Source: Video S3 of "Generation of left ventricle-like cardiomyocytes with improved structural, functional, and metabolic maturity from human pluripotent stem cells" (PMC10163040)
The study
The authors differentiate human pluripotent stem cells into cardiomyocytes with either a left ventricle (LV) protocol or the standard WNT-ON/WNT-OFF protocol, and compare the cells and the engineered heart tissues (EHTs) made from them.

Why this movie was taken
It is one of a pair comparing EHTs from the two protocols. It shows a day 14 EHT made from day 40 LV-protocol cardiomyocytes, about one million cells cast in fibrin and attached to silicone posts. Single bright-field view, greyscale, no fluorescent marker. The exact cell line, and whether the tissue is electrically paced or beating spontaneously, are not stated for this movie. Frame interval, duration and scale are not given; many frames in the file are repeats.

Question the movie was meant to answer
Does the tissue contract, how often, and how much does it move or shorten with each contraction?

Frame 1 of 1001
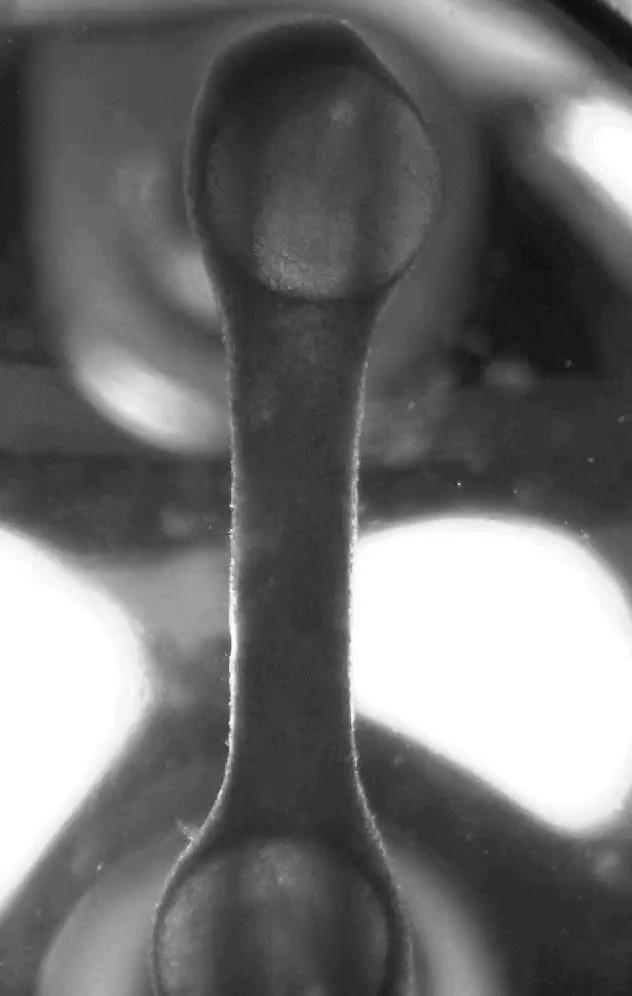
About one million LV-protocol cardiomyocytes have become a single strip of engineered heart muscle, anchored by a loop of tissue around each of two silicone posts. In EHTs generally, cells cast in fibrin pull on and remodel the gel over days, and the strain held between the posts helps them align lengthwise and couple electrically through gap junctions. The narrow, straight-sided shaft flaring smoothly into both loops fits such compaction under lengthwise tension by day 14; its dense, light-blocking body suggests closely packed cells and matrix, although individual cells and sarcomeres cannot be resolved.

In each beat, an action potential should let calcium in through L-type channels and trigger further release from the sarcoplasmic reticulum. Calcium binding to troponin then allows myosin to pull on actin, and reuptake of calcium brings relaxation. If the cells fire together, their forces sum along the strip and draw the posts inward, and the posts' elastic recoil helps re-lengthen it. The movie therefore tests whether the tissue beats, how regularly, and how far it shortens.

For now the strip is intact and attached at both ends, with no obvious tear or local pinching. One frame cannot show whether it is resting or mid-beat, so this post spacing is only a provisional reference length.

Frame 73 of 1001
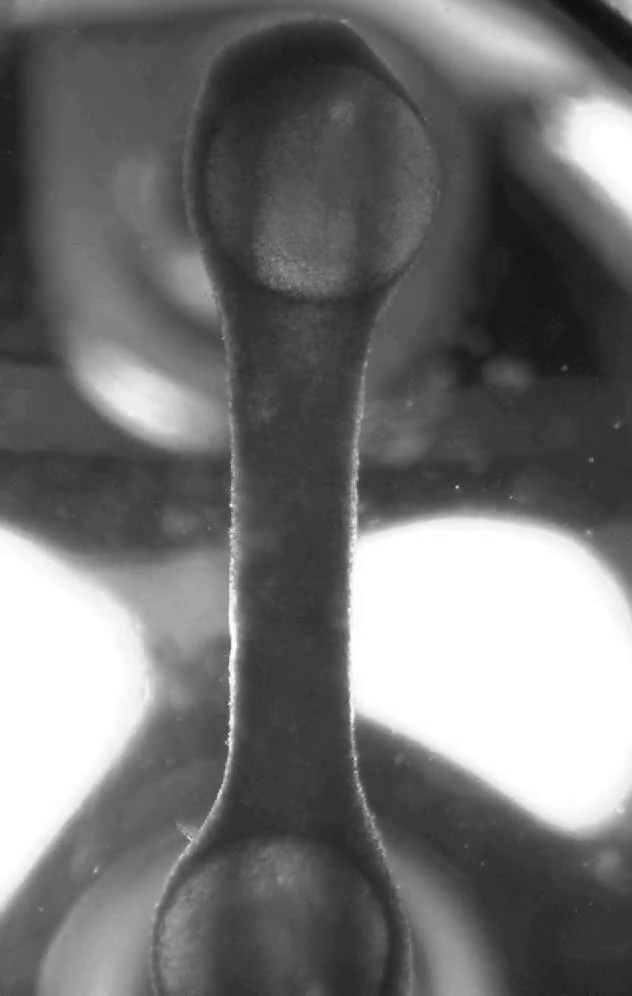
The muscle strip stays at rest throughout this interval, with no visible contraction. The spacing of the two post loops changes by less than 0.1%, the shaft and the small tag of tissue beside the lower loop keep their places, and particles in the medium drift, so real time is passing.

The simplest reading is a quiet interval between beats, in which most myosin would be kept off actin by low calcium while the posts' elastic pull balances the strip's passive and any resting tension. That makes the first frame's post spacing a better candidate for resting length, since a twitch would be expected to pass its peak and relax.

The unknown frame interval limits this inference, because the span may cover little real time. The stillness therefore cannot yet separate a slow rhythm, a tissue waiting for a pacing pulse, or one that does not beat.

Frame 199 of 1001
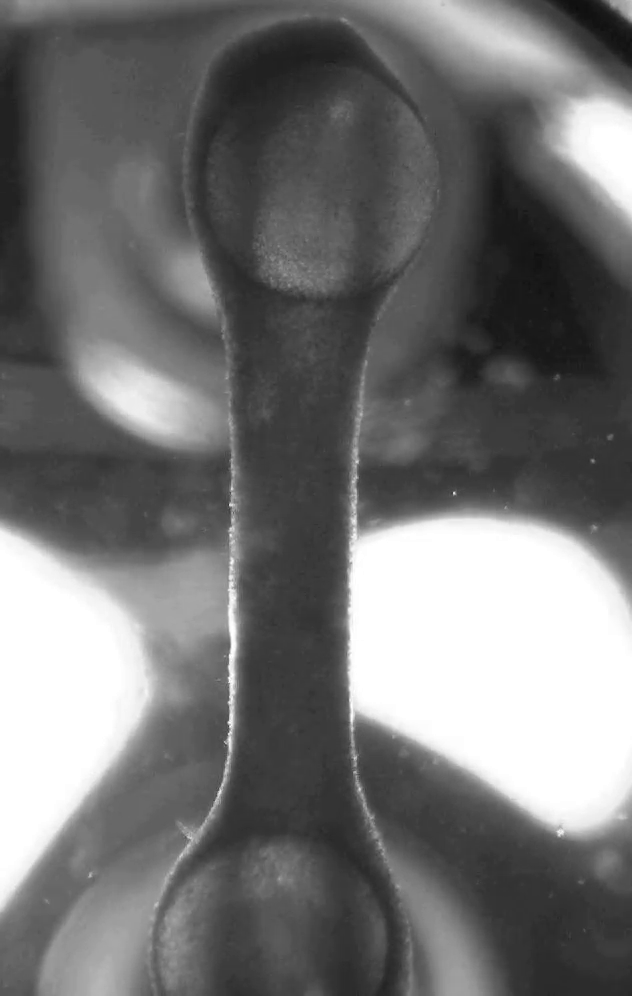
The engineered muscle still shows no contraction: the post spacing is steady to about 0.1%, and the shaft's outline and the tag beside the lower loop stay put. Particles in the surrounding medium keep drifting, so the stillness belongs to the tissue and not to a frozen image.

Because the strip does not shorten at any point in the interval, a sustained contracture developing here is unlikely, and the post spacing gains support as the resting length. The cardiomyocytes are probably in diastole, with calcium held low by reuptake into the sarcoplasmic reticulum and by export, and few myosin heads cycling on actin. In other work, more mature ventricular-like cells tend to fire spontaneously less often, so a long pause would be compatible with that, but would not demonstrate it. The rhythm cannot yet be judged.

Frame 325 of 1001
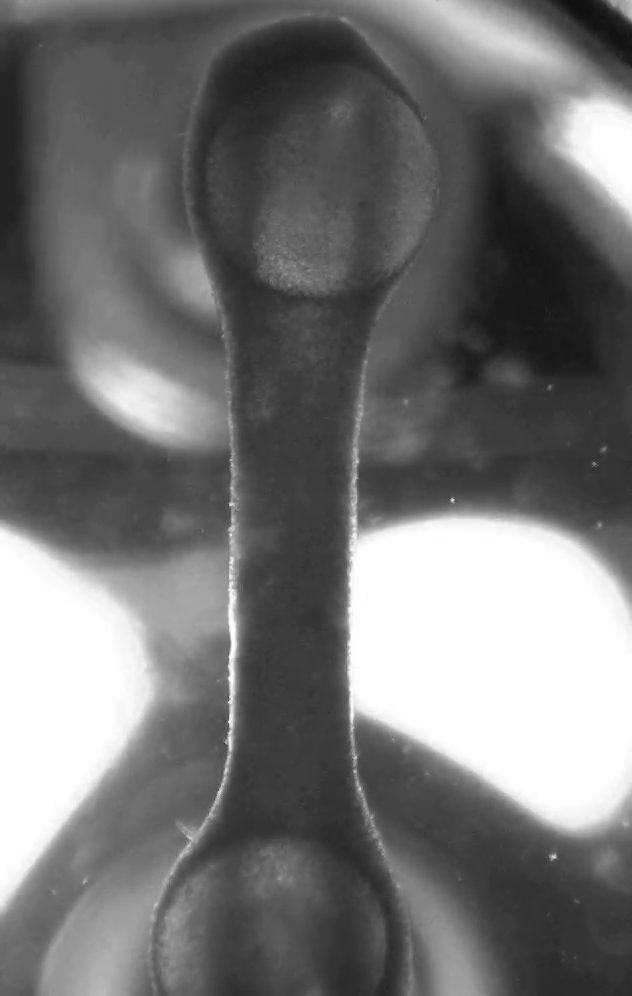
The cardiomyocyte strip stays at rest through this interval too. Both post loops, the shaft and the tissue tag near the lower loop hold position, while particles in the medium keep drifting, so real time continues to pass without a visible beat.

The strip is not shortening. If anything it has lengthened very slightly, by about 0.2% of the post spacing since the first frame, with most of that early and almost none now. Such a fading creep could be the viscous tail of recovery from a contraction before the movie began, but it is too small to prove one. Resting tension and the posts' elastic pull now seem balanced. Nor does any stretch of the shaft bulge or narrow, as might be expected if one group of cells contracted strongly against passive neighbours, although weak local twitches could go unseen in such dense tissue.

A rapid rhythm is now unlikely, unless the frames are very closely spaced in time. Infrequent beats or no beating at all remain possible. Low spontaneous pacemaker activity is one possible cause, but the stillness alone says nothing about whether these cells could contract if stimulated.

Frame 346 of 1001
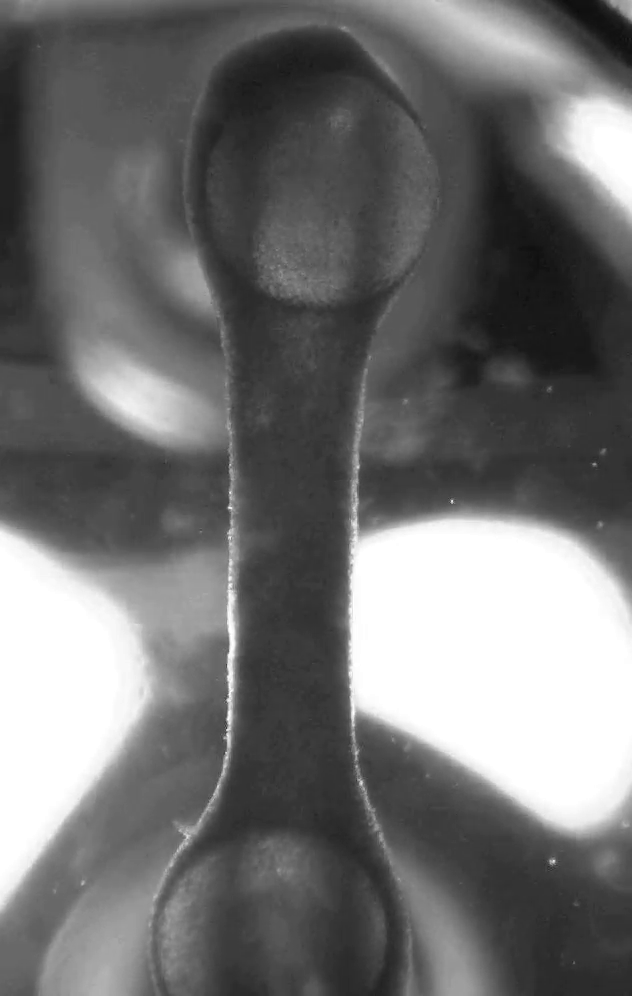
The engineered muscle has begun to contract. Its two post loops move toward each other while the fixed surroundings stay still, so the tissue itself is shortening rather than the whole view drifting. The strip holds its resting length until about frame 340, then shortens at every step, bringing the posts about 2.5% of their resting centre-to-centre spacing closer so far. Both ends move inward together and by nearly equal amounts.

An action potential has probably spread through the coupled cardiomyocytes and raised calcium, and myosin is now pulling against the posts' elastic resistance. The shaft shows no local pinching or bulging, which fits activation along its length, although conduction is too fast to follow here.

This rules out the earlier possibility of a tissue that does not beat, and supports the long stillness as diastole. The peak, the rhythm and whether a pacing pulse triggered the contraction remain unknown.

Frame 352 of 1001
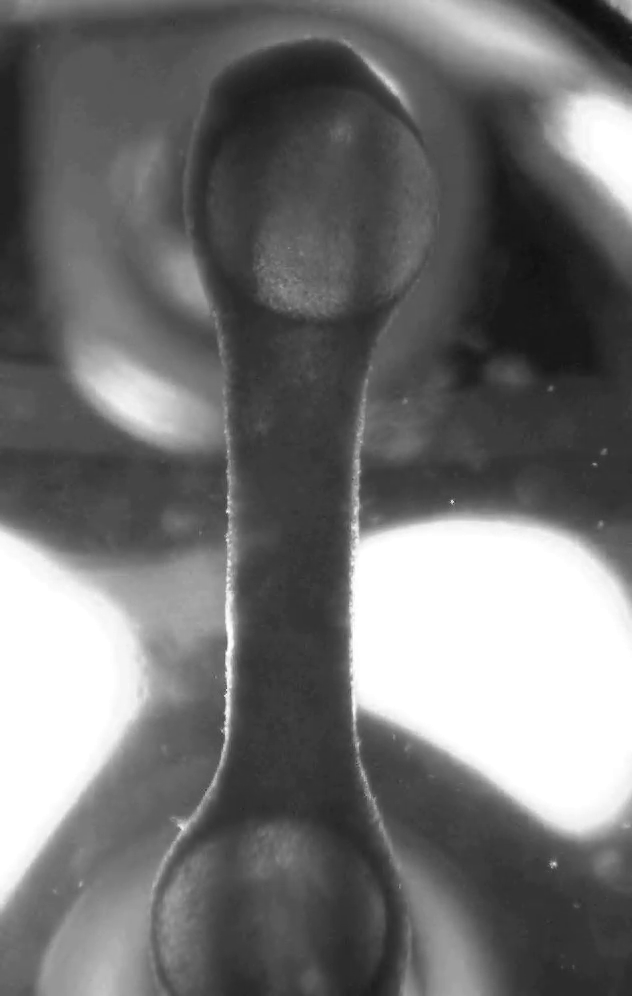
The cardiomyocytes are still in the rising phase of the same contraction, with myosin force exceeding the posts' elastic resistance. Both post loops move inward at every step, bringing the posts about 2.6% closer since the previous note and roughly 5% closer than at rest. Shortening reaches its fastest rate here, at about 0.45% of post spacing per frame, and there is no plateau or reversal, so the peak has not been reached. Calcium probably remains high enough to keep crossbridges cycling while the bending posts add load that should eventually slow the shortening.

The two loops travel almost equal distances, as expected when one continuous strip pulls with the same tension on two similar posts. The shaft shortens without a local pinch and widens by about 5%, as muscle that keeps its volume must when it shortens. Both ends pulling inward together supports well-coupled cells contracting along the strip, although calcium and conduction are not visible here. Rhythm and trigger remain unknown.

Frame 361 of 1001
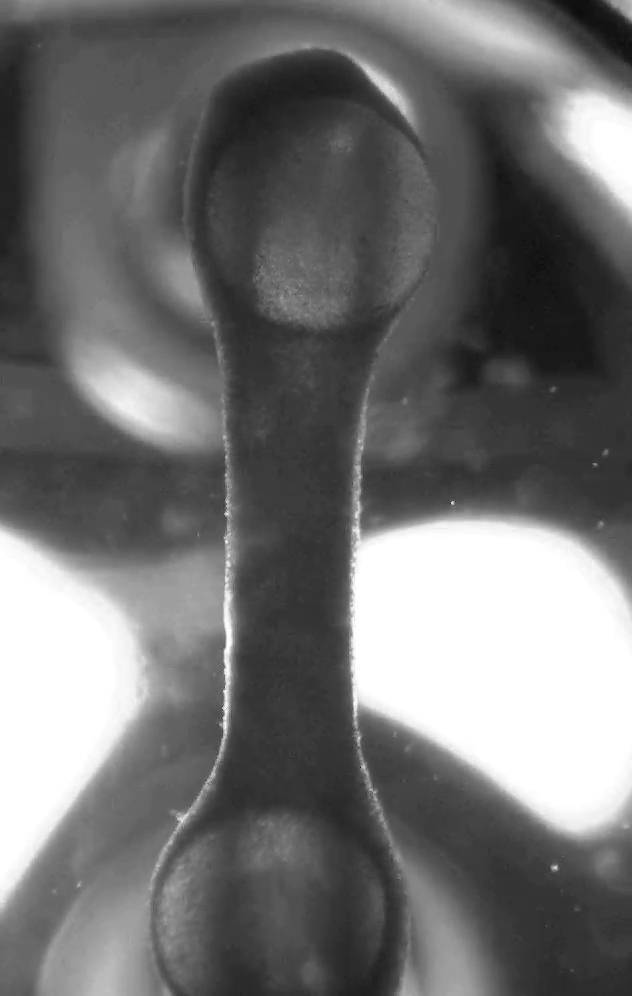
The cardiomyocytes are still shortening the strip, but more slowly, so the contraction appears to be nearing its peak. Both post loops move inward, bringing the posts about 3% closer and the total to roughly 8% of resting spacing. The steps shrink steadily, to about half of the fastest rate by the end of the interval. Neither loop has moved back outward.

Slowing is expected as the bending posts raise the load: in muscle generally, crossbridges shorten more slowly against greater force, and shortened sarcomeres generate less of it. Calcium is probably also starting to fall as the sarcoplasmic reticulum takes it up, but the movement cannot separate these causes. The loops travel with their posts without slipping or tearing, so the tissue is transmitting its force to the anchors. The shaft has thickened along its whole length, by roughly a tenth, which is what near-constant muscle volume would produce as the strip shortens.

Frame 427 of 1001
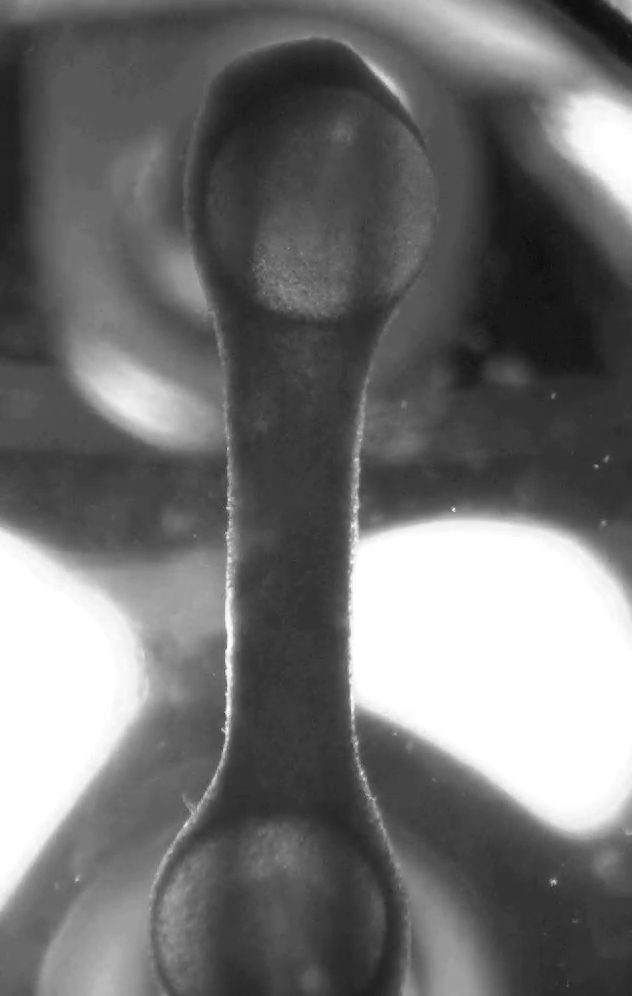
The cardiomyocytes reach peak contraction early in this interval and then begin to relax. The posts first move about 2% closer, peaking near frame 380 with a spacing about 10% shorter than at rest. Because the loops around the posts hardly change, this equals about 14% shortening of the free strip between the post faces. Points along the shaft have moved in proportion to their distance from a still point near its middle, and the whole shaft is over 10% wider, so the strip shortened evenly. That is direct support for activation along its full length.

After a brief hold both ends move outward at a slow, nearly constant rate, undoing a little under half of the shortening so far. The tissue tag swings from trailing outward to pointing inward, as fluid drag would produce when its loop reverses.

Calcium is probably being pumped back into the sarcoplasmic reticulum by SERCA and exported by the sodium–calcium exchanger. As it leaves troponin, fewer crossbridges form and the bent posts stretch the strip again. This re-lengthening is about a quarter as fast as the fastest shortening; in cardiac muscle generally, calcium removal and crossbridge detachment set this pace. The two ends retreat together without local bulging. Whether the strip regains its full resting length remains to be seen.

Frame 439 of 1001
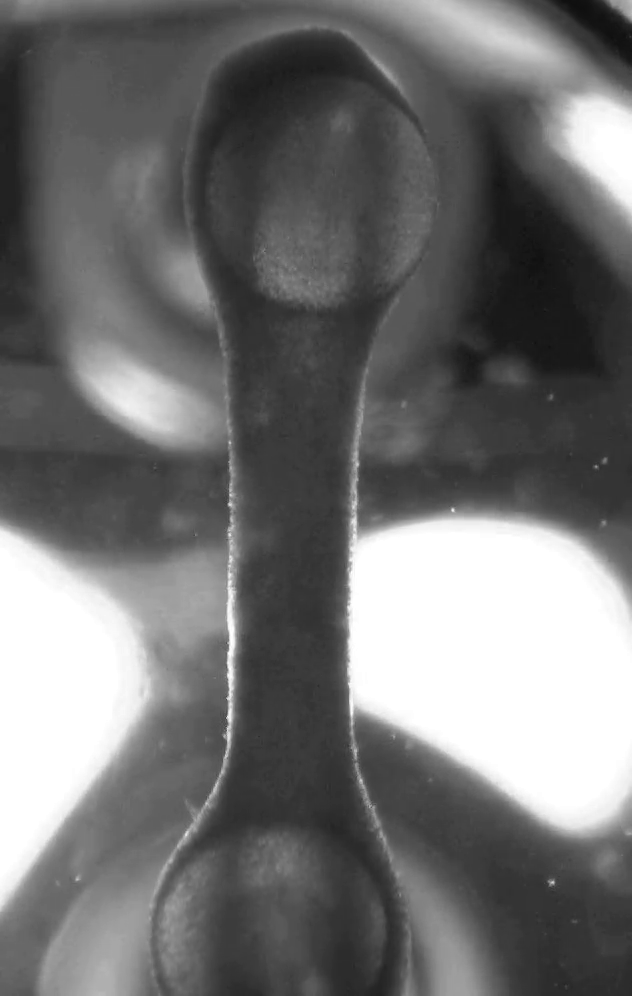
The cardiomyocytes are relaxing faster now. Both post loops move outward with no reversal, parting by a further 2.6% of resting spacing, so about 3% of the shortening remains. The retreat accelerates through the interval to roughly twice its earlier pace, although it stays slower than the fastest shortening.

Relaxation therefore has two phases here, a slow steady one and then a fast one. Isolated heart myofibrils released from calcium also lose force slowly at first and then quickly, because crossbridges detach while sarcomeres still hold their length, until some sarcomeres give way (PMC7932984). A similar switch could contribute here, but a late, steeper fall of calcium against the pull of the bent posts would look the same.

The final approach to diastole has not begun. Both ends move together and the shaft shows no local bulge. No second activation interrupts the relaxation, so the beat remains a single twitch and the rhythm is still unknown.

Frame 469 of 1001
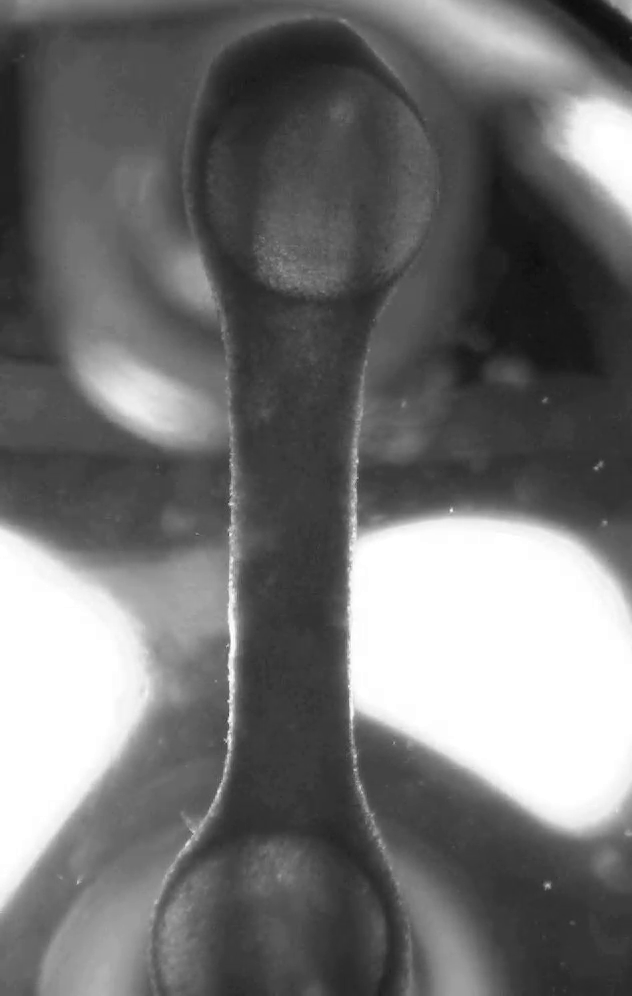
The cardiomyocytes complete nearly all of their relaxation here, and the strip settles close to its resting length. The post loops part by a further 2.6% of resting spacing, leaving about 0.5%. Most of this comes early. The steps then shrink until the last few moments look almost the same, while the shaft stays evenly wide and no new contraction interrupts.

This slowing is the final approach to diastole that was missing before. As the posts straighten, their restoring pull weakens, while the last crossbridges detach and the tissue's viscosity damps the return. Calcium is probably near its diastolic level, with SERCA and the sodium–calcium exchanger having removed most of it.

The near-full recovery argues against a large lasting contracture or the loops slipping on their posts. The tissue has thus made one complete twitch, bringing the posts roughly 10% closer. It took about 40 frames to reach its peak and nearly twice as long to relax by nine tenths. A second beat is needed to judge rhythm.

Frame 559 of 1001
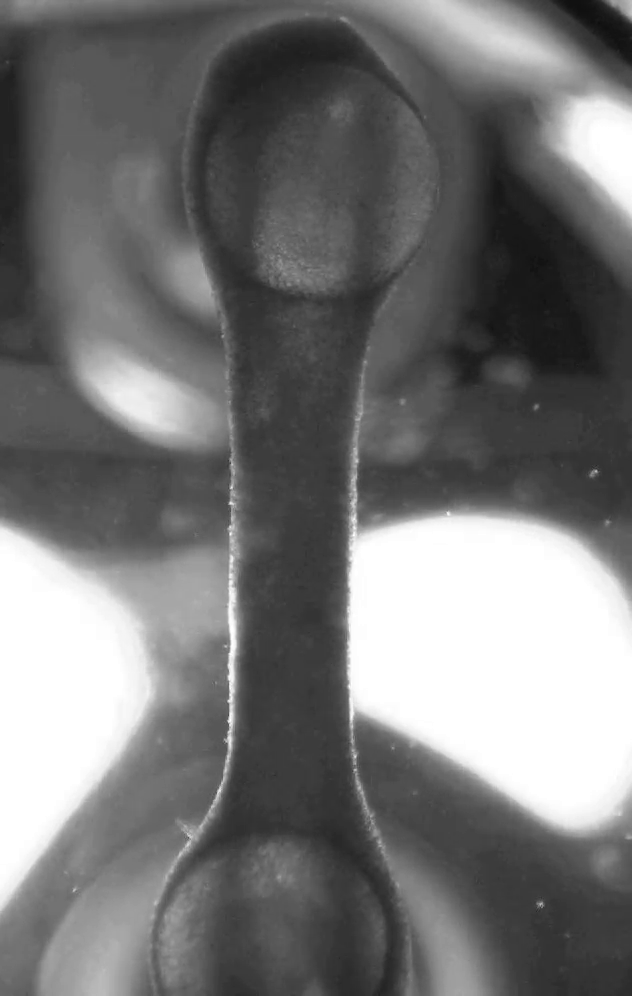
The cardiomyocytes have entered a second quiet interval, and the strip shows no new contraction. Its recovery ends in a long, slow tail: the posts go on parting ever more slowly through the interval, by only about 0.3% of their resting spacing in all, leaving about 0.2%. The tissue tag beside the lower loop also settles slightly away from its inward-pointing position, as expected once its loop stops moving and the drag on it fades. Particles in the medium keep drifting, so real time is passing.

Recovery is therefore almost complete, and the posts' elastic pull nearly balances the strip's passive and any resting tension. Viscous creep of cells and matrix is a likely cause of the slow tail, with a few remaining crossbridges as an alternative. Calcium is probably back near its diastolic level, and the sarcoplasmic reticulum may be reloaded for the next release. No early aftercontraction is visible. The pause fits infrequent beating or a wait for a pacing pulse, and only a second beat can give the interval.

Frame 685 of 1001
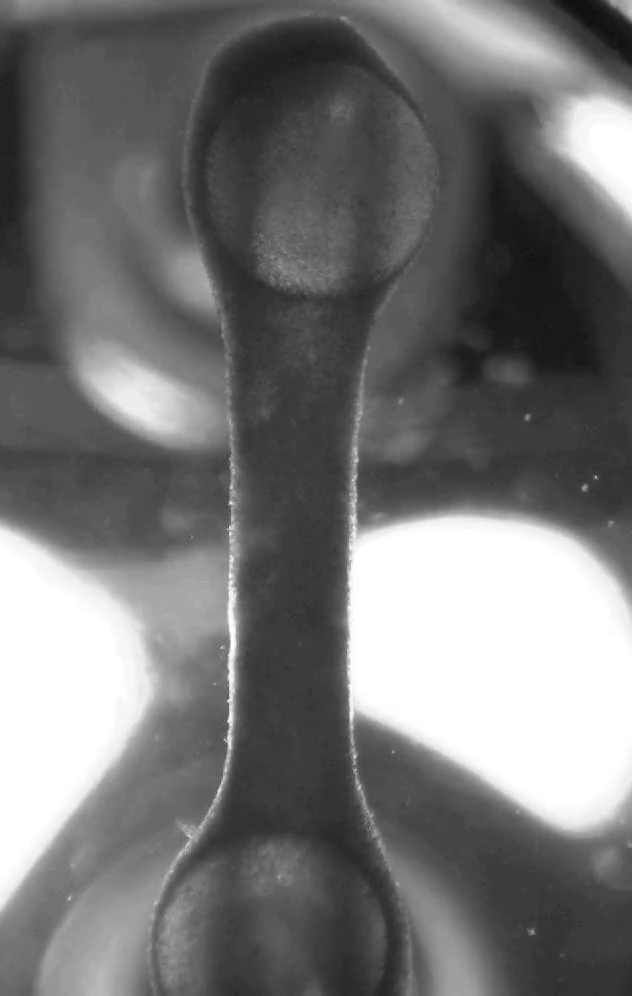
The cardiomyocytes remain in diastole, and the strip shows no second beat. The post spacing changes by only about 0.1% and the shaft keeps its width, while particles in the medium keep drifting, so real time is passing.

The pause since relaxation now spans more frames than the whole twitch did. Calcium is probably held low, with the posts' pull balanced by passive and any resting tension. Recovery appears stable: the strip does not creep shorter, as rising diastolic calcium might cause, and shows no aftercontraction. The cells are probably excitable again by now, so they may simply be awaiting a slow spontaneous trigger or a pacing pulse. Stillness cannot tell these apart.

